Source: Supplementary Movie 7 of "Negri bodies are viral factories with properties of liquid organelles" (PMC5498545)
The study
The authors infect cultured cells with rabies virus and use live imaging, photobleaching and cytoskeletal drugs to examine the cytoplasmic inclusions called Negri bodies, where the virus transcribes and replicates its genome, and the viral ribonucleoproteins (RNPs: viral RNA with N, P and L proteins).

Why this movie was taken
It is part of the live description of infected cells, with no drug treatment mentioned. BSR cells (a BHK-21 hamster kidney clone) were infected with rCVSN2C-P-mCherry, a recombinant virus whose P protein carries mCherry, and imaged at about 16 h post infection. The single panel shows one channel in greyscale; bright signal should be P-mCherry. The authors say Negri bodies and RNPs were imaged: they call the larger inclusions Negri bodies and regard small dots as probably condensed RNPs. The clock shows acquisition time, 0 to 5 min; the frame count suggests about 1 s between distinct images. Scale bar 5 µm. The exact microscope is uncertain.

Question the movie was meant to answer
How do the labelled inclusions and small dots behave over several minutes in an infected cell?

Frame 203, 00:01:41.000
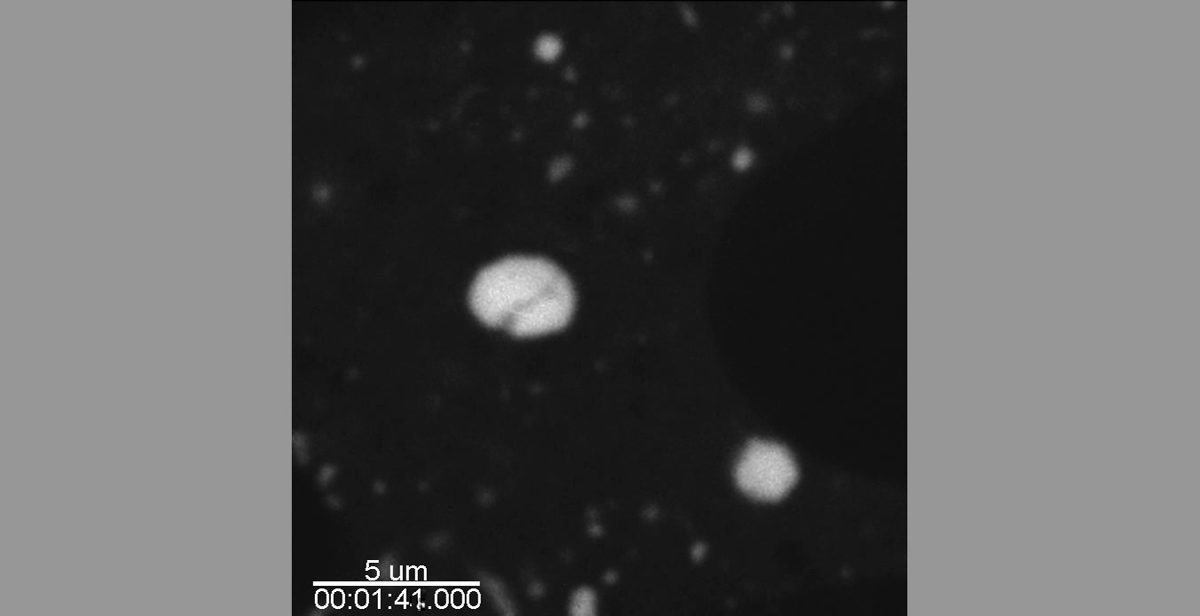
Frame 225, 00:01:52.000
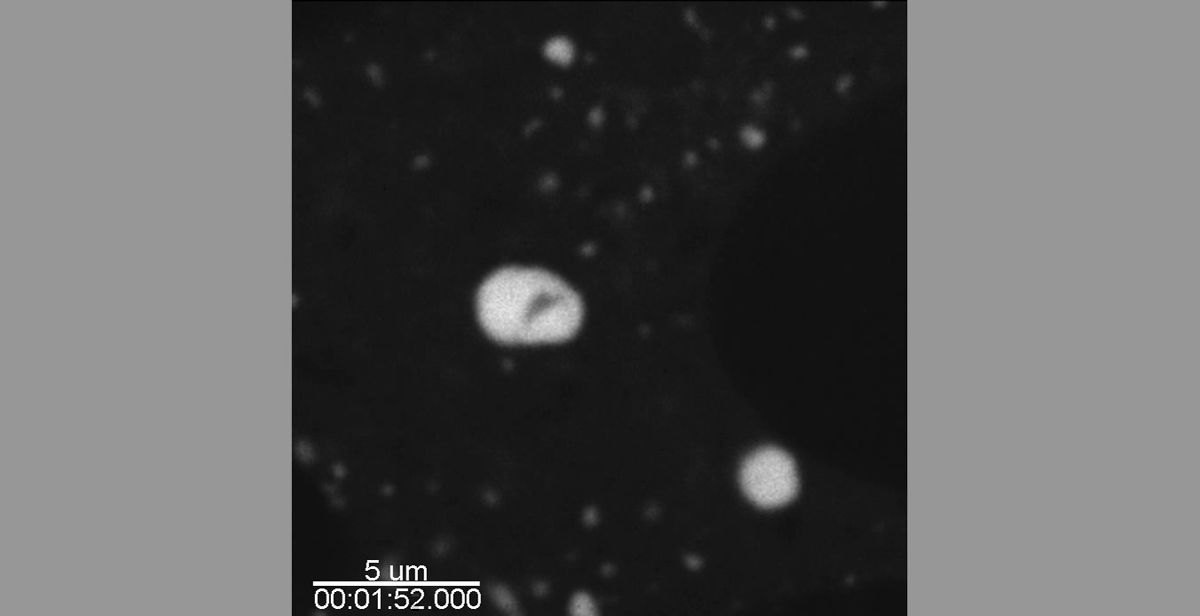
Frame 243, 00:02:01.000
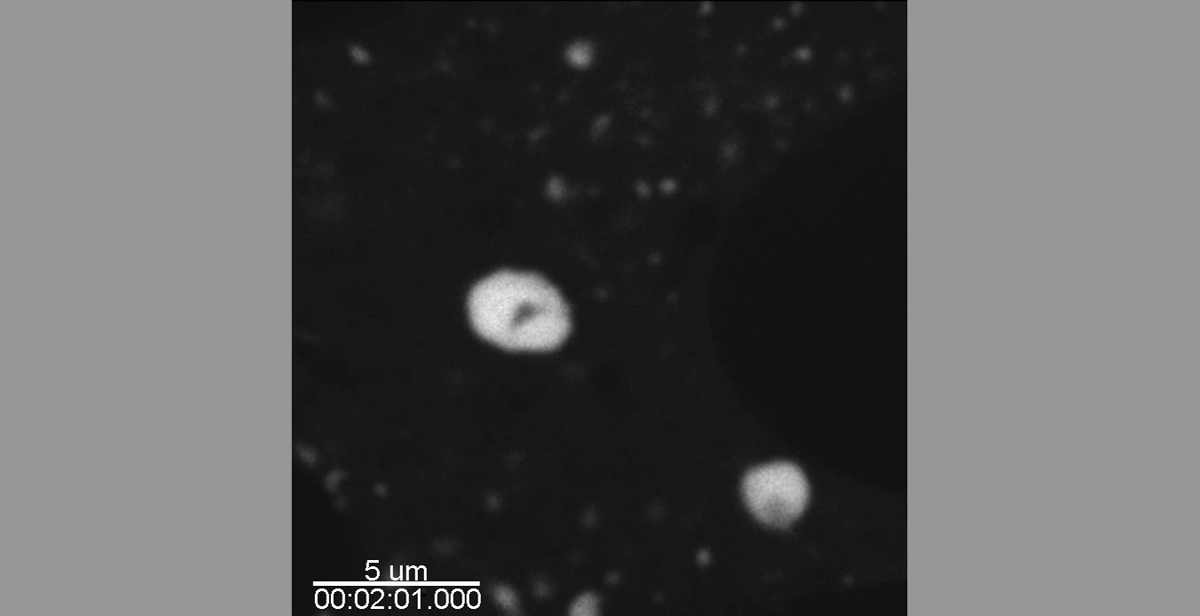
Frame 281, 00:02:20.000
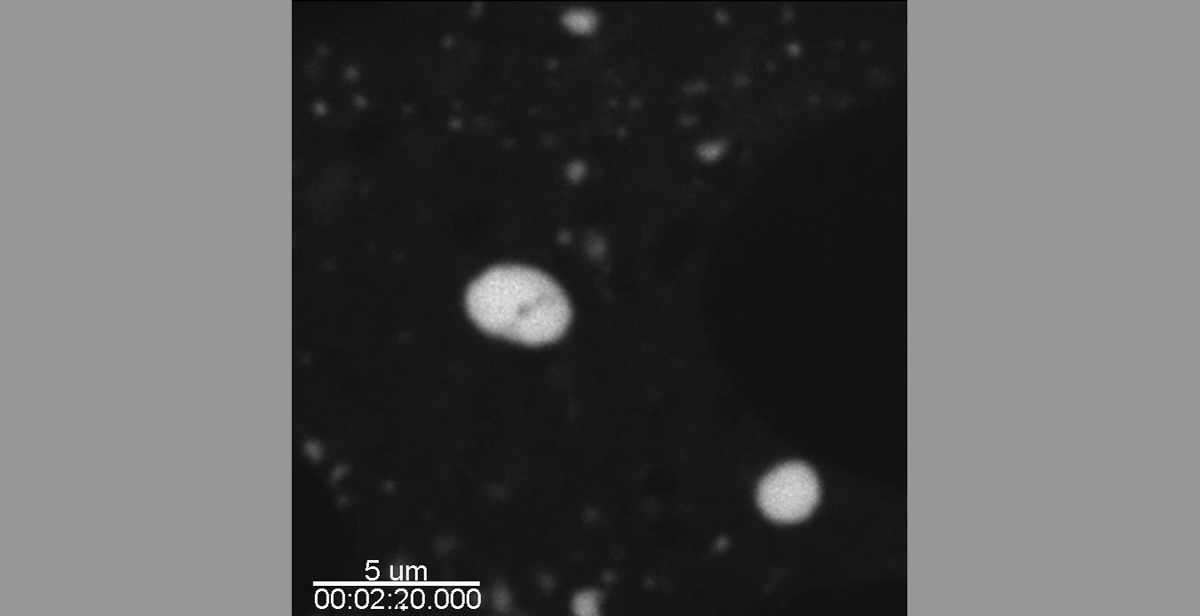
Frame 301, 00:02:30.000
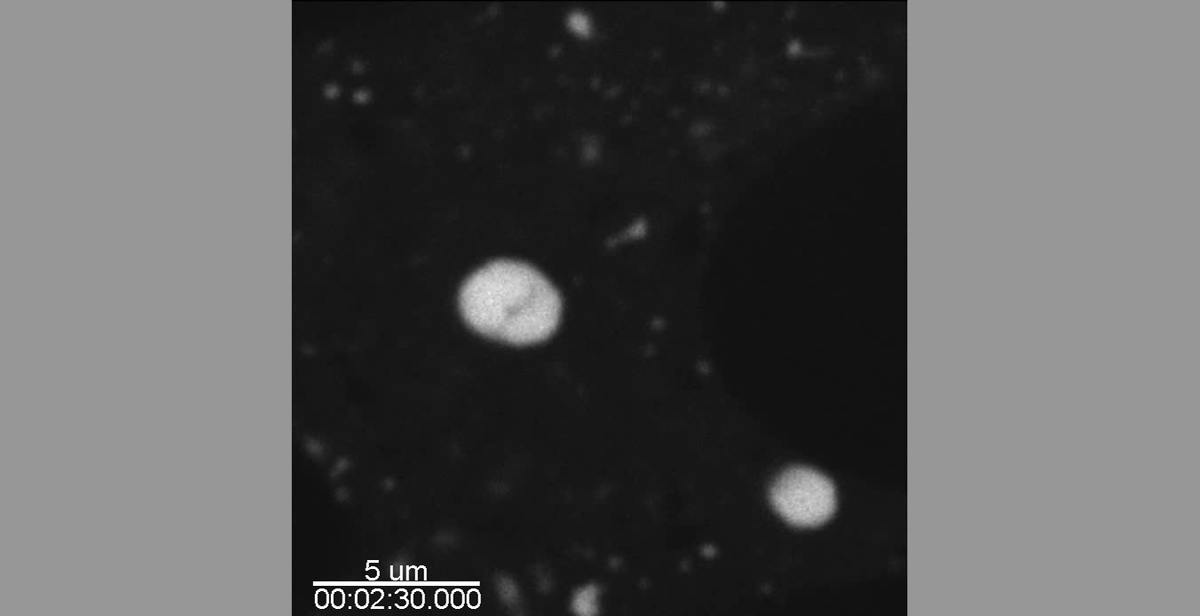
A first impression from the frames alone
A second rod leaves, this time from the nuclear-side body, in a nearly constant direction. A thread of about 1.5 µm is attached at 127 s. It becomes a rod joined only by a faint trace at 128 s and lies 2.9 to 3.7 µm away at 129 s, the tip moving roughly 1 µm per second. A similar sequence from a different body suggests that release is a repeated behaviour of these factories. Speed and straightness fit motor transport, but this is inferred because no track is labelled. A faint dot lay about 0.8 µm off this side at 126 s, so a passing particle is not excluded. The body is boxy at 128 to 130 s and then rounds, as expected after a local pull.

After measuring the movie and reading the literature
Rod leaves rabies factory; already reported as ejection
A faint rod about one micrometre long appears to leave a rabies virus factory within three seconds, which is the ejection the authors already report in this movie, and one similar exit in one cell treated with a microtubule-destroying drug means that motor pulling is not shown.

What cannot be shown comes first. This movie labels neither nucleocapsids nor microtubules, the factory's signal is too noisy to reveal a 1% loss, and exits were not scored in the tubulin movie. Cause and mechanism are therefore untested.

Negri bodies are liquid droplets in which rabies virus copies its genome, and new nucleocapsids must leave them. The first reader saw a thread emerge from the body beside the nucleus and depart as a rod. The pixels confirm that sequence once, in one body. A thread of about 1.3 µm is attached at 127 s, a rod about 1 µm long lies beyond the edge at 128 s with a faint trailing trace, and the piece is at the image border at 129 s. It is not a video ghost. It moves at about 1.0 to at least 1.5 µm/s.

Three details do not hold. The path curves: the axis turns from about 31° to about 3°. The dot at 126 s is probably unrelated, because a weak spot is there from 124 s and again at 129 s. The body's shape is within its normal wobble; it lurched by 0.45 µm and returned, but across the exit line, which gives no sign of a pull.

The best reading is ejection followed by directed movement. A passing particle remains possible: other dots use the same corridor, and one particle disappeared at the body's left side ten seconds earlier. The rod shape may partly be motion blur.

Two of five other movies opened show a comparable exit, one event each. In Movie 6 a rod becomes a free dot in the next frame, moving about 0.9 µm and then more slowly. In the nocodazole movie an elongated piece appears to leave a body and moves 1.1 µm in one second. One N-P inclusion shows nothing comparable, though an earlier, clipped measure did not discriminate. Two movies were not scored. Motor-like speed alone does not show a motor.

This is the source paper's own claim. It cites this movie for ejection, shows rod-like ejections in Fig. 5a, marks an ejection in nocodazole in Fig. 5b, plots matching speeds, and argues that exit is microtubule-independent. PMC9767369 treats it as established and finds nucleocapsids excluded from P droplets.

What is left is one loose end: the nocodazole piece seems to travel farther than the text's statement that ejected pieces stay nearby. It is one event, and its arrival is blurred by changes in the neighbouring body itself.

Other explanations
1. A particle passing over, under or beside the body, about 20%. For: a single optical view; other dots use the same corridor, one at 135-138 s moving toward and then away from the body, and one streak at 142-143 s with no visible contact. A particle touches the left side at 116-117 s and disappears there; its summed signal (3,200-5,800) overlaps that of the rod. Against: no incoming particle in the seconds just before, and continuity with the edge.
2. The 'rod' is a moving dot smeared during exposure; as an account of the SHAPE about 40%. For: successive segments (x about 501-537, 536-568, from 588) nearly tile, and exposure time is not given in the passages I read. Against: the few other fast dots found (0.6-0.75 µm/s, only 5 tracks) are mostly compact, median 0.47 x 0.38 µm, and elongated slow objects occur at 148-157 s. This changes rod versus dot, not the exit.
3. Motor pull on the body, about 10% on present evidence. For: the speed is in the range of transported RNPs (Fig. 5c), and the only out-and-back lurch meeting my post hoc criteria falls at 127 s. Against: the lurch is across, not along, the exit axis, and a similar exit occurs in nocodazole (n = 1).
4. Compression or ghost artefact, below 2%: no residual in adjacent frames.

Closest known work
Nearest: PMC5498545 (source; text passages, Fig. 5, review file and supplement text opened): same phenomenon, same movie, same speed range. What is left is only the frame-by-frame description of this event and the distance travelled by one piece in nocodazole. PMC9767369 (opened, passages): cites RNP ejection from Negri bodies as established and reports that purified nucleocapsids are excluded from P condensates, in line with a solubility-driven exit; no rod kinematics in the passages read. PMC7326962 (opened, passages): VSV RNPs mostly jiggle, with brief directional runs of 0.2-1 s; release from inclusions was not found there. PMC7407605 and PMC6923871 (search abstracts only, not opened): Ebola and Marburg nucleocapsid-like structures, long-distance transport; the Ebola abstract ties it to actin.

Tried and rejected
Integrated signal loss of the body: noise (3.9%) exceeds the rod's share (about 1%), so uninformative. Body recoil as evidence of pulling: one vertical lurch meets my post hoc criteria, at 127 s, but it is perpendicular to the exit, so rejected. Speed-versus-elongation over all linked dots: no clear rise with speed but dominated by mislinking, and only 5 four-frame fast tracks found, so weak. Ring transient search found the event at 126-127 s but also body and halo changes elsewhere, so it does not count exits. A nearer-ring contrast measure gave larger values for the minimal system (median 10.5) than for this body (8.6), but on a clipped crop; it was dropped. A second attempt was also clipped and was replaced by a check, which uses a ring farther out.

